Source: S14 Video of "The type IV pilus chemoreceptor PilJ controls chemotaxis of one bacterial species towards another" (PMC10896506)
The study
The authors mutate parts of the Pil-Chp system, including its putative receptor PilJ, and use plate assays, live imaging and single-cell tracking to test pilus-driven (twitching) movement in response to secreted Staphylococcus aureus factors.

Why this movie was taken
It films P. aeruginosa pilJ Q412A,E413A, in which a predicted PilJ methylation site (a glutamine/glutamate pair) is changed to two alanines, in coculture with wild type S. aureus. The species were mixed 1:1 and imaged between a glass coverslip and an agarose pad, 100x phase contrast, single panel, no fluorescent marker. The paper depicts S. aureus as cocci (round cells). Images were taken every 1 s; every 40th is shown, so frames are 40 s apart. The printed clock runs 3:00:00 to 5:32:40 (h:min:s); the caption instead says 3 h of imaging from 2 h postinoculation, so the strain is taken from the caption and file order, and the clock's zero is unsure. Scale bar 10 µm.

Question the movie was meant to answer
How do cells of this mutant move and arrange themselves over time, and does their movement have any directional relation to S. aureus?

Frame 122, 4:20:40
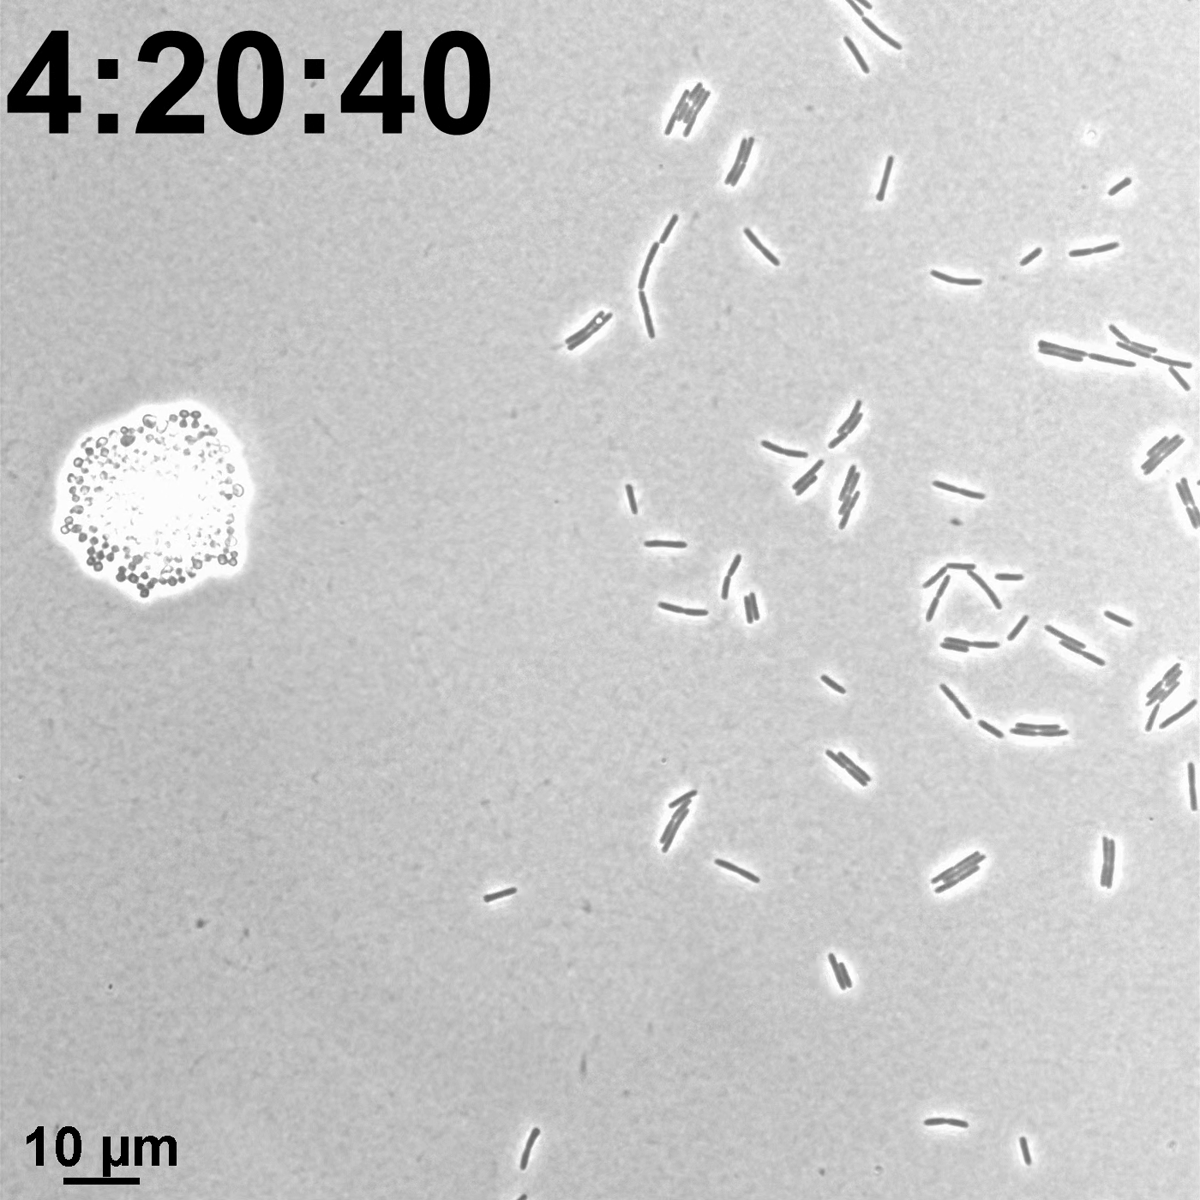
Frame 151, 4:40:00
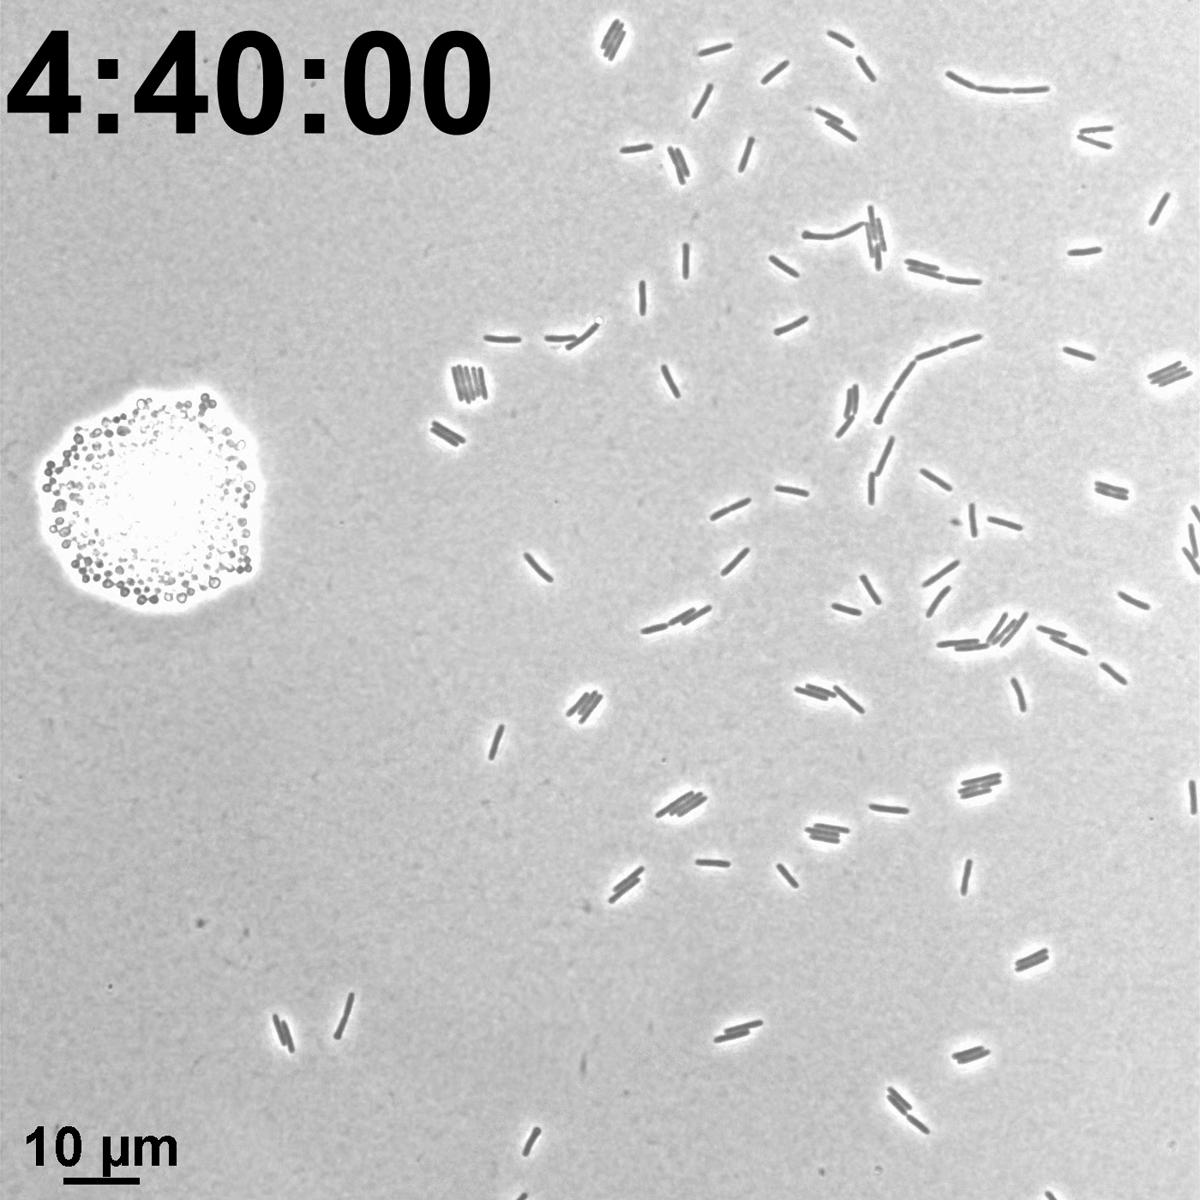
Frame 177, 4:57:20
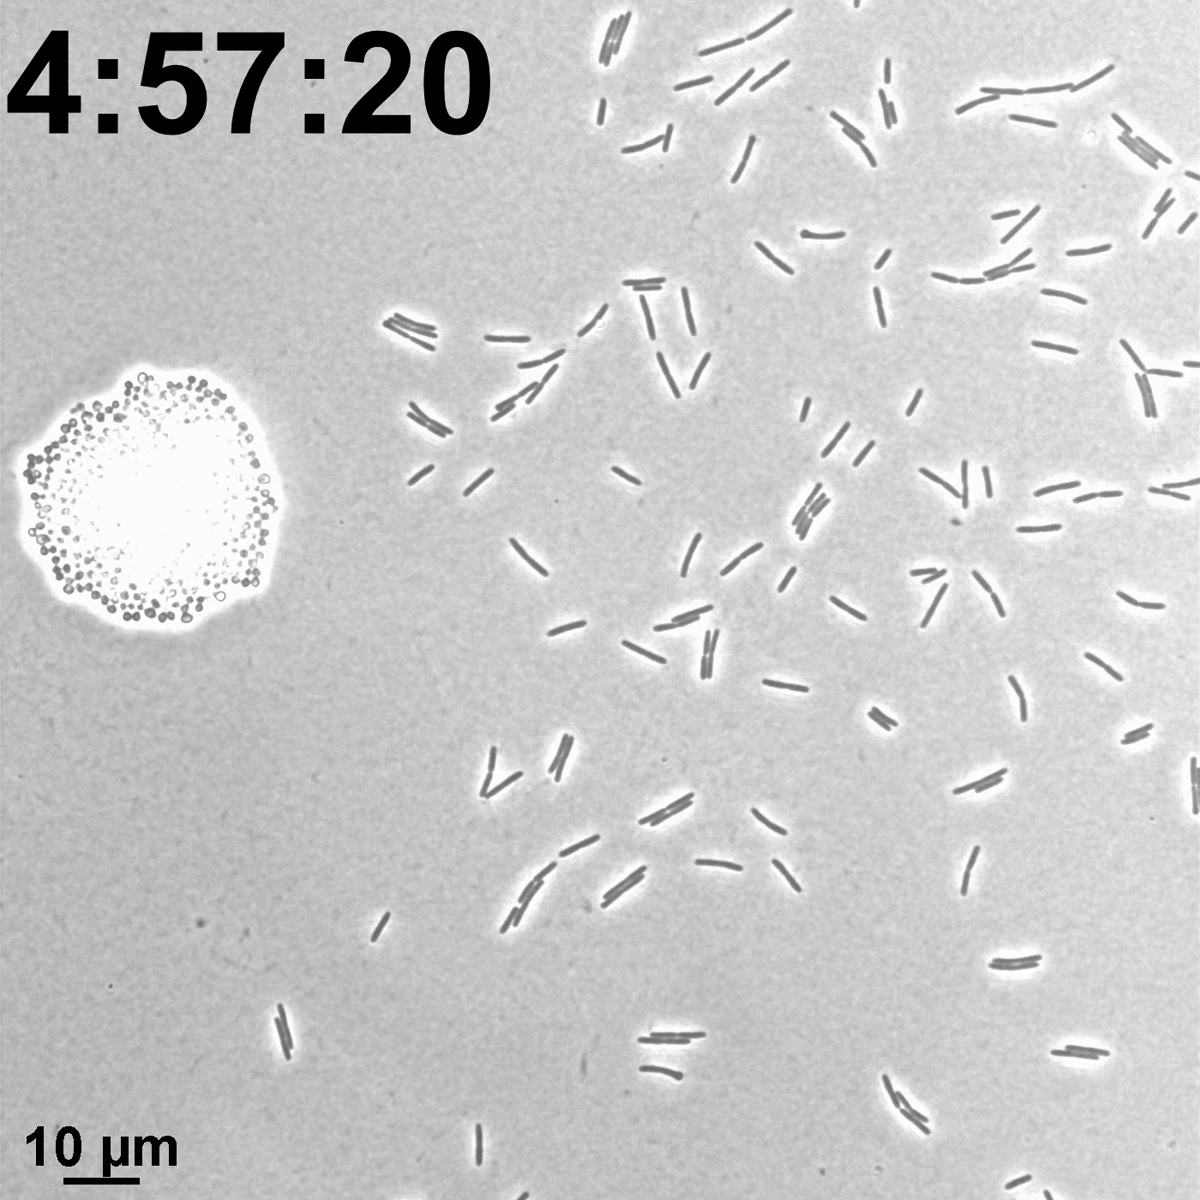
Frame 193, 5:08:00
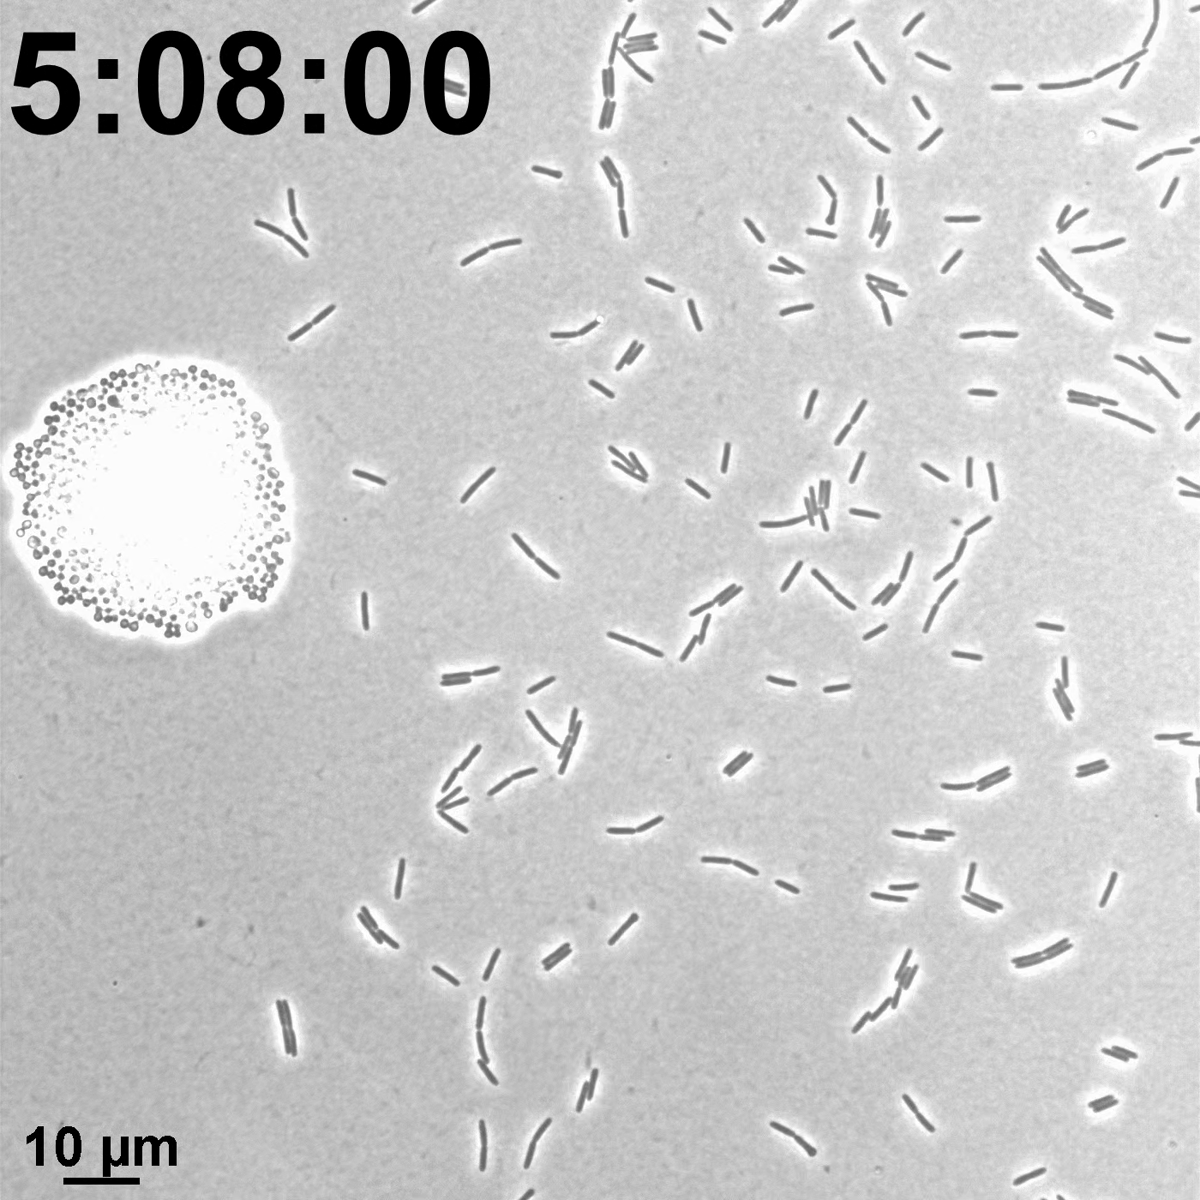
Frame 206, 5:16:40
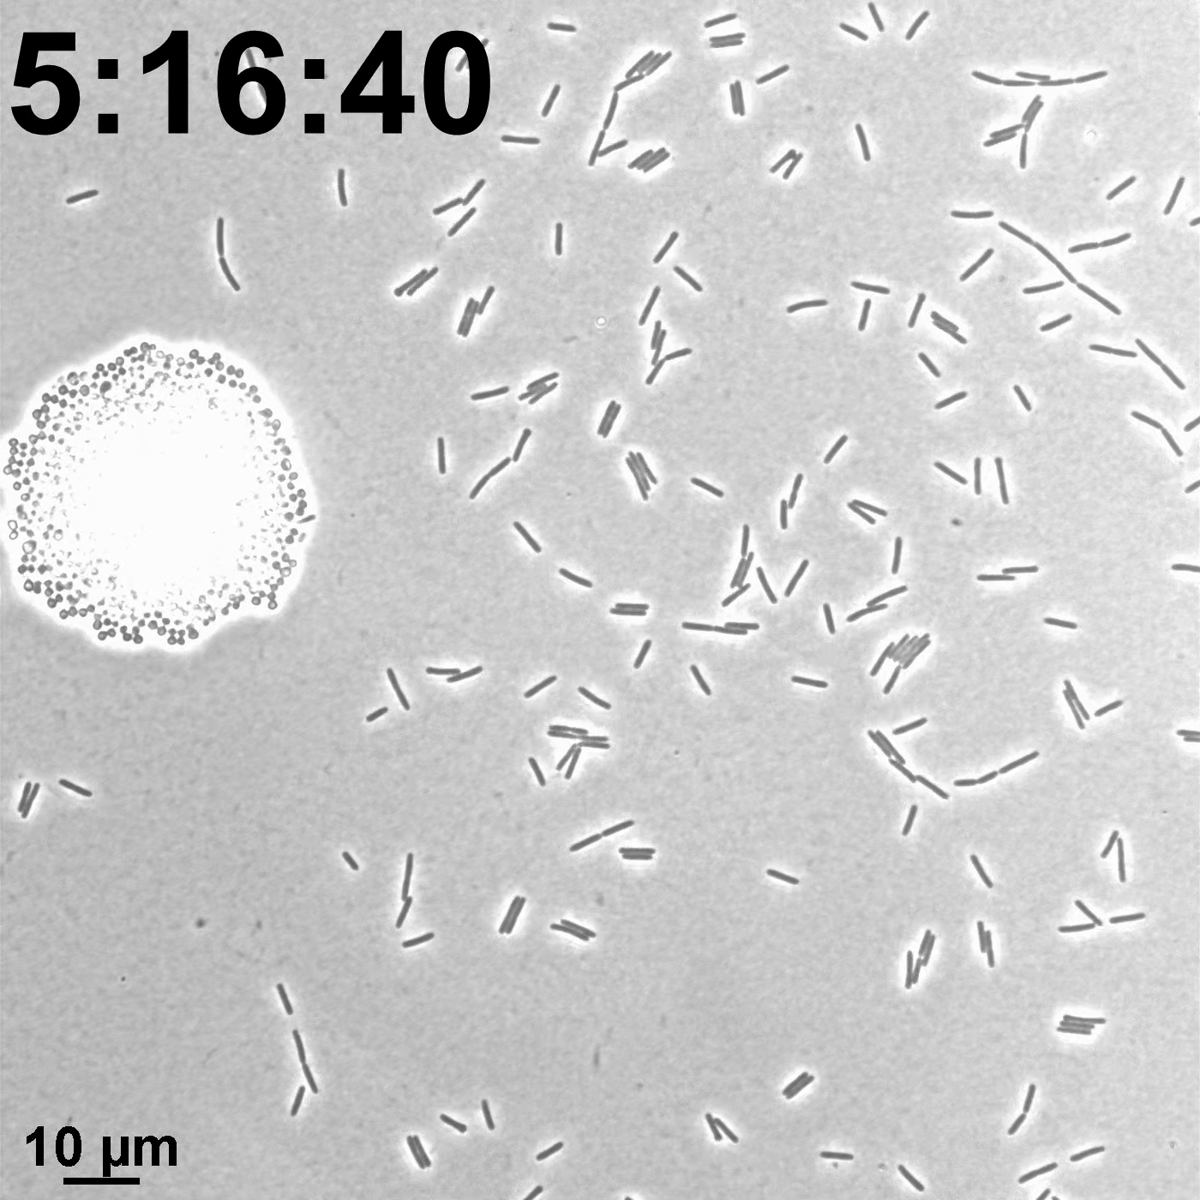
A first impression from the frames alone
The leading raft seems to make a steered U-turn near S. aureus, not a reversal. Seen: between 4:35 and 4:48 the raft first travels obliquely toward the colony, then past its upper flank, then away. The rods' shared long axis appears to rotate with the path, from steep at 4:40 to oblique at 4:44:40 to nearly perpendicular to the first heading at 4:48:40. Earlier notes said the raft 'reversed' or 'backed' away, but this sequence fits the same leading ends being kept through a curve. Known: Pil-Chp controls which pole deploys pili, and reversals are a main steering move of twitching cells. Inference: a raft could turn by unequal pulling across its width, which would be a group steering mode separate from pole switching. If so, loss of approach in this mutant need not be read as faulty reversal.

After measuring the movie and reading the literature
A bacterial raft curves round without visible reversing
One small side-by-side group of Pseudomonas rods drove round a half-circle with the same ends in front, 28 µm or more from a Staphylococcus colony, and I found no sign that the colony steered it.

First, what could not be tested: the file holds one frame every 40 s, so brief paired reversals are not excluded; pili are not labelled, so what pulls the raft is unknown; and the wild-type movies offered no comparison.

Twitching cells pull themselves along with pili at one end, and the textbook way to change direction is to switch ends. Did this raft of about five rods switch ends as it left the S. aureus colony, or drive round a curve?

It drove round a curve. From frame 144 to 167 the rods' shared axis swings about 174° clockwise and the travel direction swings with it; 23 of 23 steps are forward along the axis, three of them resting on an axis set by eye. It almost stalls at frames 156-157, then leaves with the same ends in front. Two corrections: the raft gains rods, then loses a colony-side pair at frames 150-151, and it never comes nearer than about 28 µm to the colony edge.

Is this a group steering mode? A second raft curves about 89°, a free pair in monoculture 121°, and a ΔflgK pair about 200°. But big one-way turns are uncommon: 7 of 145 group runs in this movie and 11 of 226 single-rod runs, so about equally frequent in both. Among rafts of three or more the count is 3 of 50 in coculture and 0 of 19 in monoculture (p = 0.56), too few to tell. Sign flips are common in the automated tracks, so I make no claim that rafts generally avoid reversing.

Is it steering by S. aureus? Groups show no bias to turn towards or away from the colony, though close to it the interval is wide. Single rods show small biases of opposite sign in the two coculture movies, which I do not trust.

As to cause, part of the turn coincides with shedding a pair and touching a stray rod; frames 158-165 turn without visible contact. The outer side is ahead in 11 of 15 and 15 of 20 frames in two rafts, but its lead predicts turning only weakly in the first (p = 0.06) and not in the second (p = 0.42). Unequal pulling is possible and unproven.

The source paper already found reversals rare in every strain, and reports looping groups in ΔLBD1-2, 'unlike the methylation PilJ mutant'. Its Figs 3 and 4 and S3 Fig plot principal angles and step sizes, not turning. The small addition is that two rafts of the methylation mutant also curved. Contact turning is known.

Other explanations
1) Reversal or backing away: 0 of 23 backward steps. The measure does give sign flips elsewhere; only a few were viewed. Brief paired reversals within 40 s cannot be tested. About 0.05-0.1.
2) Passive turning by contact or shedding: the turn steepens as a pair peels off (f150-151, 124° to 105°) and while a rod touches the right rear (f152-155, 99° to 57°). Against it as the whole cause: f158-165 turns 51° to 1° with no visible contact. Contributor, about 0.5.
3) Unequal pulling across the width: the outer side is ahead in 11 of 15 frames (raft 1) and 15 of 20 (raft 2). A larger lead tended to precede turning in raft 1 (rho -0.53, p = 0.06, n = 13), but not in raft 2 (rho -0.20, p = 0.42, n = 19). In raft 1 the lead shrank as clockwise turning grew (rho +0.57, p = 0.04), which suits passive relaxation of a slanted raft as well. Pulling itself cannot be measured without labelled pili. About 0.3.
4) Steering by S. aureus: multi-rod groups show no turning bias towards or away from the colony in main (-0.11° per step, CI -1.03 to 0.74; within 45 µm 0.83, CI -2.74 to 3.40; 45 tracks) or S15 (-0.41, CI -1.78 to 0.83). Against a flat null: single rods turn slightly away in main (-0.86, CI -1.64 to -0.02) and slightly towards in S15 (+1.45, CI 0.10 to 2.83), both carried by cells beyond 45 µm and opposite in sign. About 0.1.
5) Fixed turning side: none in main. S13 leans clockwise (multi-rod -0.89 ± 0.40° per step, single -2.95 ± 1.44°), not corrected for repeated cells.

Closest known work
PMC10896506 (opened, source) is the nearest: ΔLBD1-2 groups curve in wide loops; reversals rare in all strains. Same: groups changing course by curving. Differs: the paper sets this mutant apart from looping and does not compare body axis with heading. Left as new: two rafts and two pairs with the methylation-site change that curve about 89-200°, with body axis tracked in step for the two rafts.
PMC11868832 (opened): wild-type cells mostly 'touch-turn' on contact; relevant to f152-155. Differs: cell-cell collisions, not raft turns.
PMC7330051 (opened): simulated twitchers form rafts with correlated motion by excluded volume alone. Differs: simulation, no raft turn measured.
PMC12632253 (opened): review of Pil-Chp direction control; no raft turning in the passages returned.
PMC4263163 (not opened, abstract only): slingshot motion on soft surfaces.

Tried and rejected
Outer-side lead as predictor of turning: p = 0.06 in raft 1, p = 0.42 in raft 2. Colony steering of groups: no bias found, but intervals within 45 µm are wide. Low reversal rate of rafts: depends on cutoff (main, rafts 1 of 19 at 6 px with strict segments, 68 of 236 with loose ones), not claimed. Per-rod extents: too noisy. S16's -233° run: slow or stationary, uncertain linking. First raft filter too strict, null discarded. Wild-type comparison: not measurable.

